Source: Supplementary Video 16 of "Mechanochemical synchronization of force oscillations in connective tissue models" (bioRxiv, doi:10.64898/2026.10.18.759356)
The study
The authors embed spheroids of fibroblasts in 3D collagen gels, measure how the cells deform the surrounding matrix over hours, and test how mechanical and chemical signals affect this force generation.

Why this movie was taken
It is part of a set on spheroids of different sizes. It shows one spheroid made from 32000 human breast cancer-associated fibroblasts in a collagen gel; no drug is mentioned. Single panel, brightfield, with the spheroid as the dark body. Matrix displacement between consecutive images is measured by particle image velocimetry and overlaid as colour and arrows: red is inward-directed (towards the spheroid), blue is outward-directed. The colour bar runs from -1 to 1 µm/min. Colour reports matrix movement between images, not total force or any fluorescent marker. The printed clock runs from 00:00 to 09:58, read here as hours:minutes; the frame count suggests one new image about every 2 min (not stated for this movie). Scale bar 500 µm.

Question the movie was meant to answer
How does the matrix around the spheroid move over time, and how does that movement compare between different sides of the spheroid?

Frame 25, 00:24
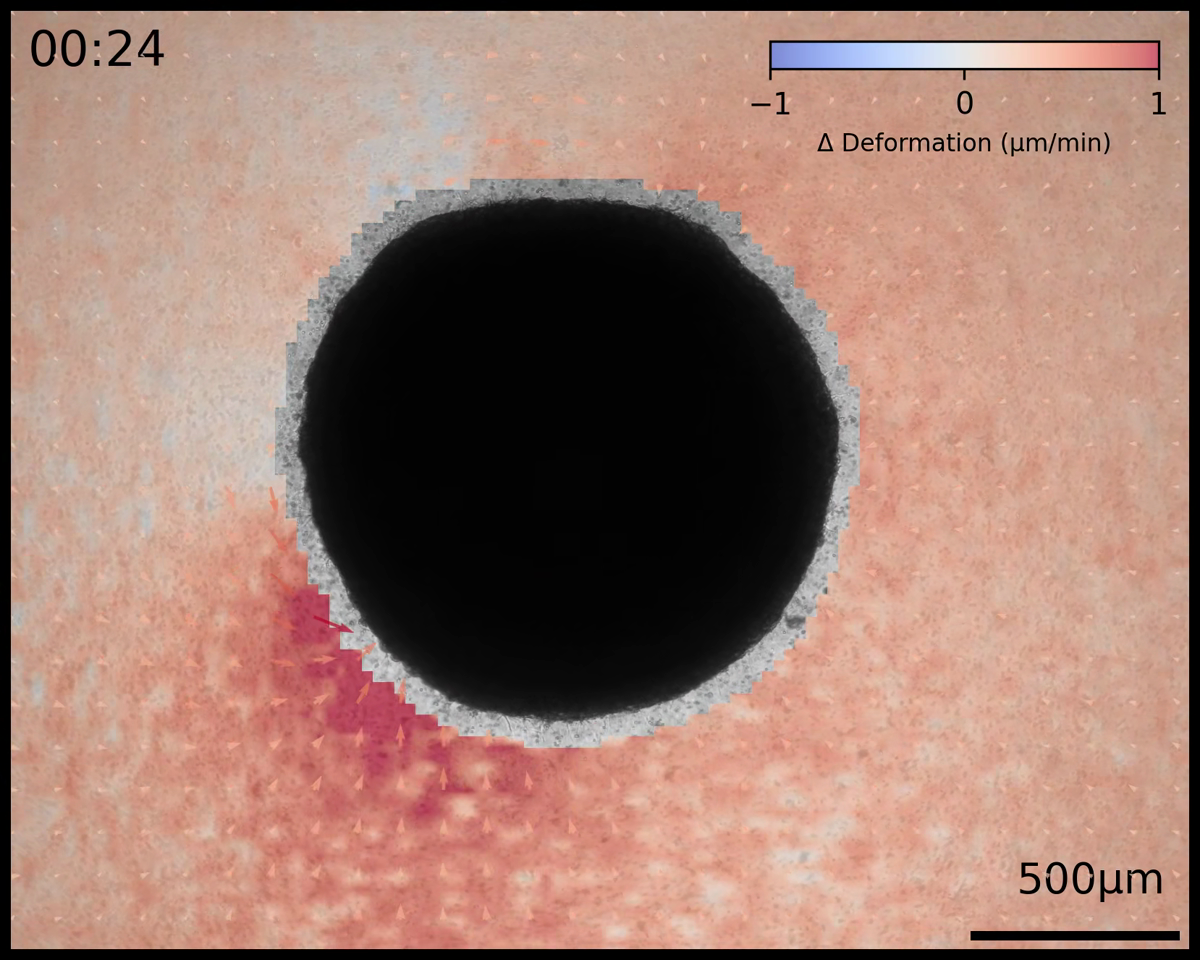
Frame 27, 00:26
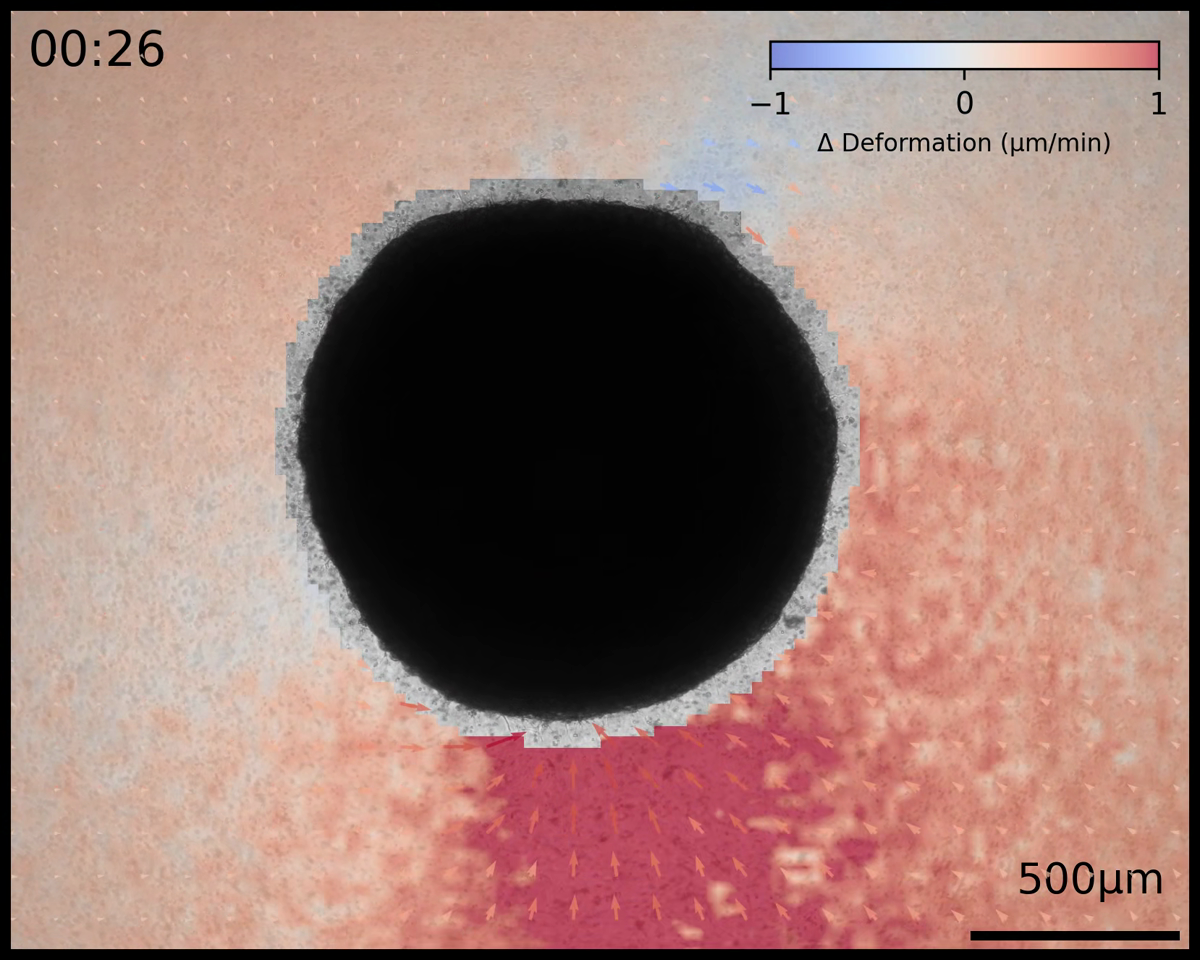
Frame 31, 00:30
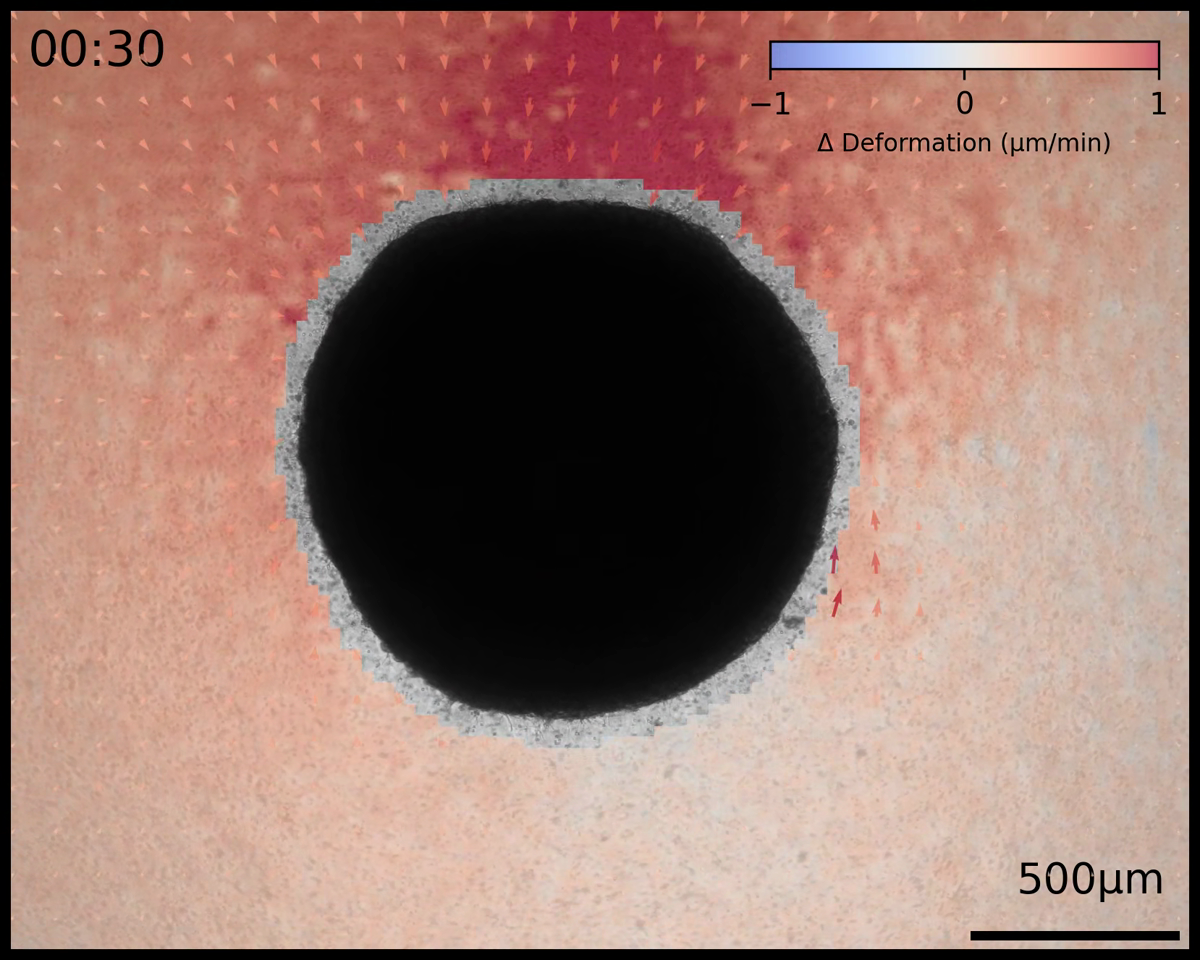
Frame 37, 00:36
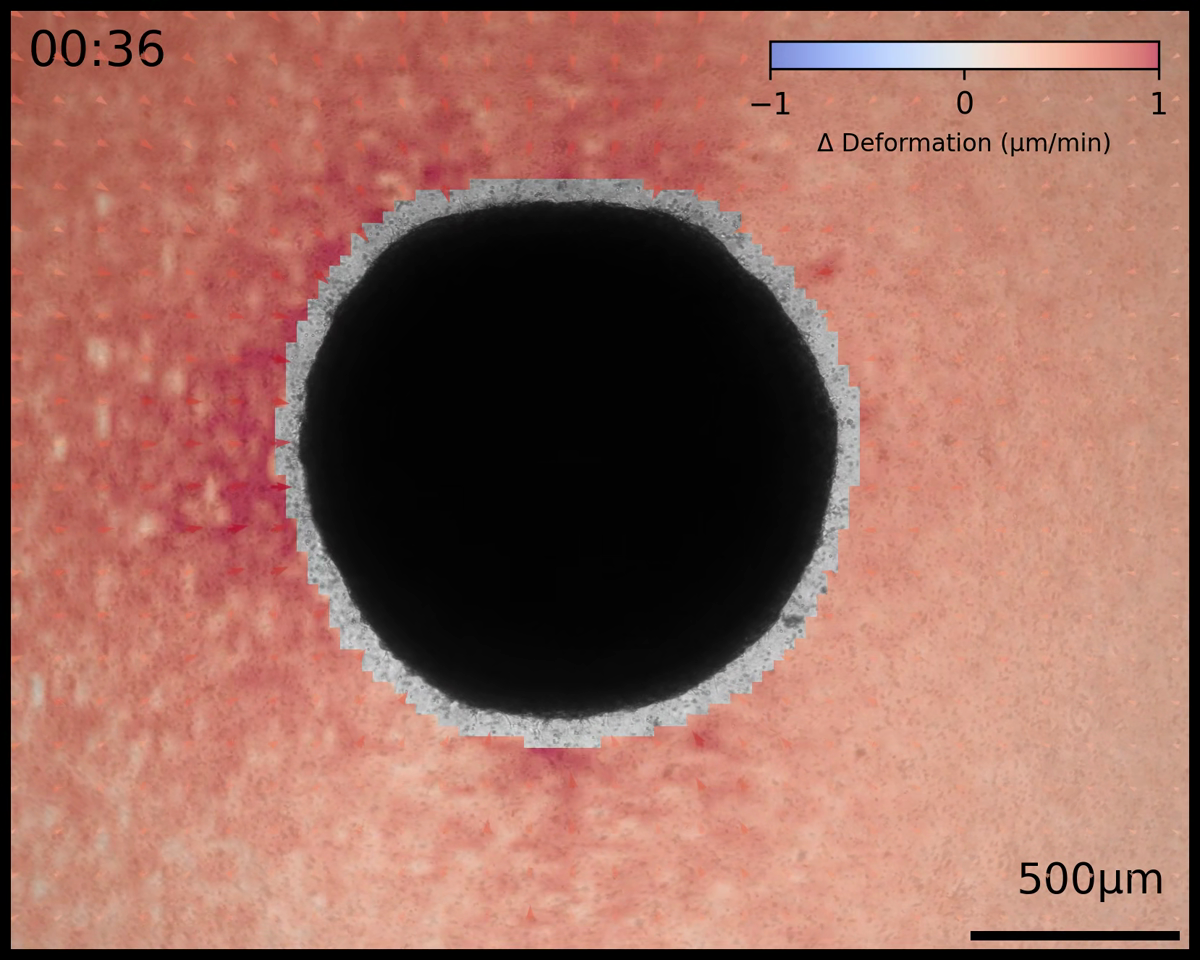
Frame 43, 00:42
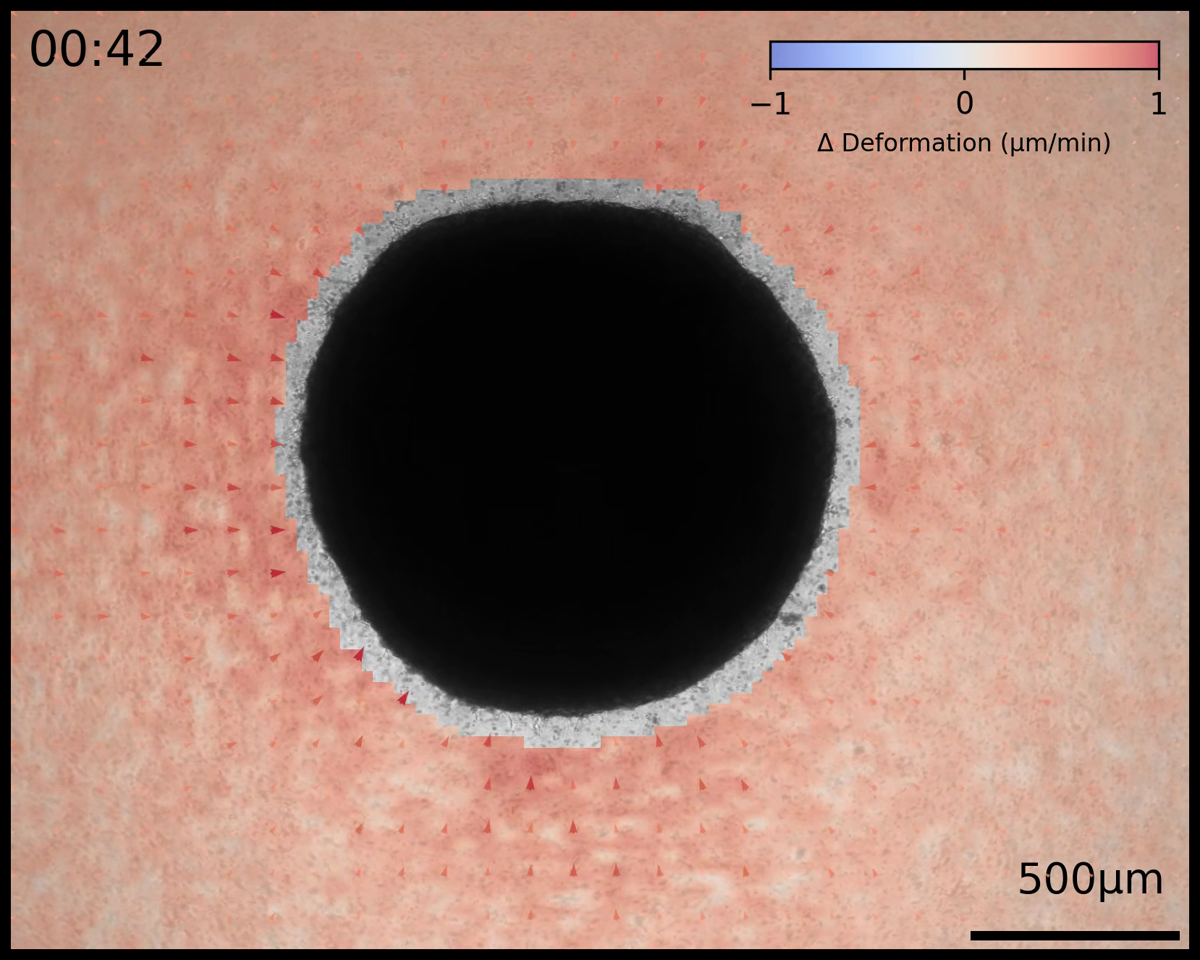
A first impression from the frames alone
Contraction waves circle the rim of a fibroblast spheroid, usually as two arms that meet and end on the far side. Seen: fast inflow starts at one part of the rim, splits into two zones that move round both sides (for example 00:24-00:26, 01:04-01:08, 05:24, 07:24), and ends where they meet. Still or outward-moving gel follows. Earlier notes count about 36 waves at roughly 0.2-0.5 mm/min, much too fast for cell migration. Established: fronts that leave a recovery zone and cancel on meeting are typical of excitable tissue. Inference: the rim cells behave as a coupled excitable sheet. The background describes inward pull and does not mention travelling pulses. The relay (calcium, gap junctions, stretch through gel or cells) is not visible.

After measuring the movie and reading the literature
Two-armed contraction waves circle a fibroblast ball
In 31 of 37 pulses of this one ball of fibroblasts, the timing of gel movement fits a wave that starts on one side, runs round both flanks and ends on the far side, a pattern the authors already plot and measure.

The cause of the waves cannot be settled from this movie: there is no calcium signal, no local trigger and no killed-spheroid control. What can be checked is the movement, and it is real.

Plotting overlay colour in 5-degree sectors against time turns most pulses into a V. Of 37 candidate pulses in this one spheroid, 33 could be timed all round and 31 fit a wave with one origin and one meeting site at R2 above 0.85; a one-way ramp fits worse in all 33. Arms travel at 173-928 um/min, mean 437. Intervals shorten from 20-42 to 10-13 min. The pulse at frames 100-112 is nearly one-armed and three others are irregular. The reader's description holds as 'usually', not always.

Do arms end on meeting? In the 14 slow, well-fitted pulses, the signal where a surviving arm should appear averages +11.7, against -57.6 for the first passage. No synthetic positive control was run, and fast pulses were not tested. Optical flow on raw brightfield of the same specimen gives moderate support (r = 0.37, falling to 0.07 when rotated 180 degrees).

Three results count against a simple relay reading. A cosine delay, as from breathing plus wobble, fits as well or better in 23 of 33 pulses. Sectors show 38-46 troughs, slightly more than 37. Rim-edge tracking does not agree with the overlay at zero lag. Coupled oscillators would also draw Vs without crossing, and speed rises as intervals shorten, opposite to simple excitable restitution. Excitability is therefore a plausible inference only.

Elsewhere, one 32000-cell spheroid shows weaker fronts by eye and one 16000-cell spheroid is nearly synchronous. Another 16000-cell spheroid (Video 18) changes from synchronous pulses to a one-way wave circling every 8 min for 12 turns. That resembles re-entry, in one specimen.

The source paper already has the main result: the legend of this movie, speeds and possible multiple start sites, two-arm fits in Extended Data Fig. 22, and calcium waves with gap-junction and Piezo1 drugs in Fig. 7. Left over are the cancellation test, persistent start sites (p = 0.02, one spheroid) and the re-entry reading. The nearest opened theory is PMC12395394; circulating waves in heart-cell rings are known (PMC7031392).

One correction matters. In all 10 frames compared this recording matches the Video 17 panel labelled 64000 cells (grey r at least 0.998), not the 32000 panel. The legend's 32000 appears to be a labelling slip, which matters because the paper compares wave speed by size.

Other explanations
1. Phase waves among coupled oscillators. For: fairly regular spacing, and a V-shaped delay with no crossing is also expected here, so the pass-through test does not separate it; speed rises as intervals shorten (rho = -0.42, p = 0.018), opposite to simple excitable restitution. Against: nothing decisive; the rotating wave in Video 18 is possible in both. About 40%. 2. Uniform pulse plus rigid wobble. For: modes 0 and 1 carry 75-90% of power and the cosine fit is equal or better in 23 of 33. Against: 10-25% of power lies in higher modes, and the 101-112 pulse sweeps about 290 degrees over about 11 min by eye; the gel also smooths true local waves. About 15%. The paper attributes wobbling to overlapping waves. 3. Drift, PIV or display artefact. Against: repeated pulses, moderate raw-image agreement, and a nearly synchronous 16000 panel under the same display. Under 5%. 4. Relay through the gel rather than through cells: not tested here; calcium waves in the paper show cell activity but do not exclude it.

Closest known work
PMC13738475 (the source preprint; opened but abstract only; full text read as the supplement PDF): same waves, arms, speeds and calcium. Left over: a test of arm cancellation, persistence of start sites, and excitability by name. PMC12395394 (opened): model of mechanically excitable tissue with stretch-triggered contraction, a refractory state, travelling pulses and spiral waves; a simulated 2D cell sheet, not a fibroblast spheroid. PMC7031392 (opened): circulating waves in rings of human heart cells; same ring geometry, electrically excitable cells. PMC3653915 (opened): calcium oscillations of 65-84 s in single myofibroblasts, quicker on stiffer substrates; no tissue wave in the passages read. PMC7192581 and PMC7070090: search results only, not opened.

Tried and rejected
Rim-edge tracking as confirmation: slanted bands, but r = -0.06 at zero lag, so not relied on. Front shape (two-arm against cosine): cannot separate relay from breathing plus wobble; cosine equal or better in 23 of 33. Restitution: speed rises as intervals shorten (rho = -0.42, p = 0.018), opposite to simple restitution and confounded with time and gel stiffening. One fixed pacemaker: rejected, origins persist for several pulses and then shift. The legend's 32000-cell label: rejected in favour of 64000. Not run: synthetic pass-through control, per-pulse fits in the 32000 panel, and a cell-free control.

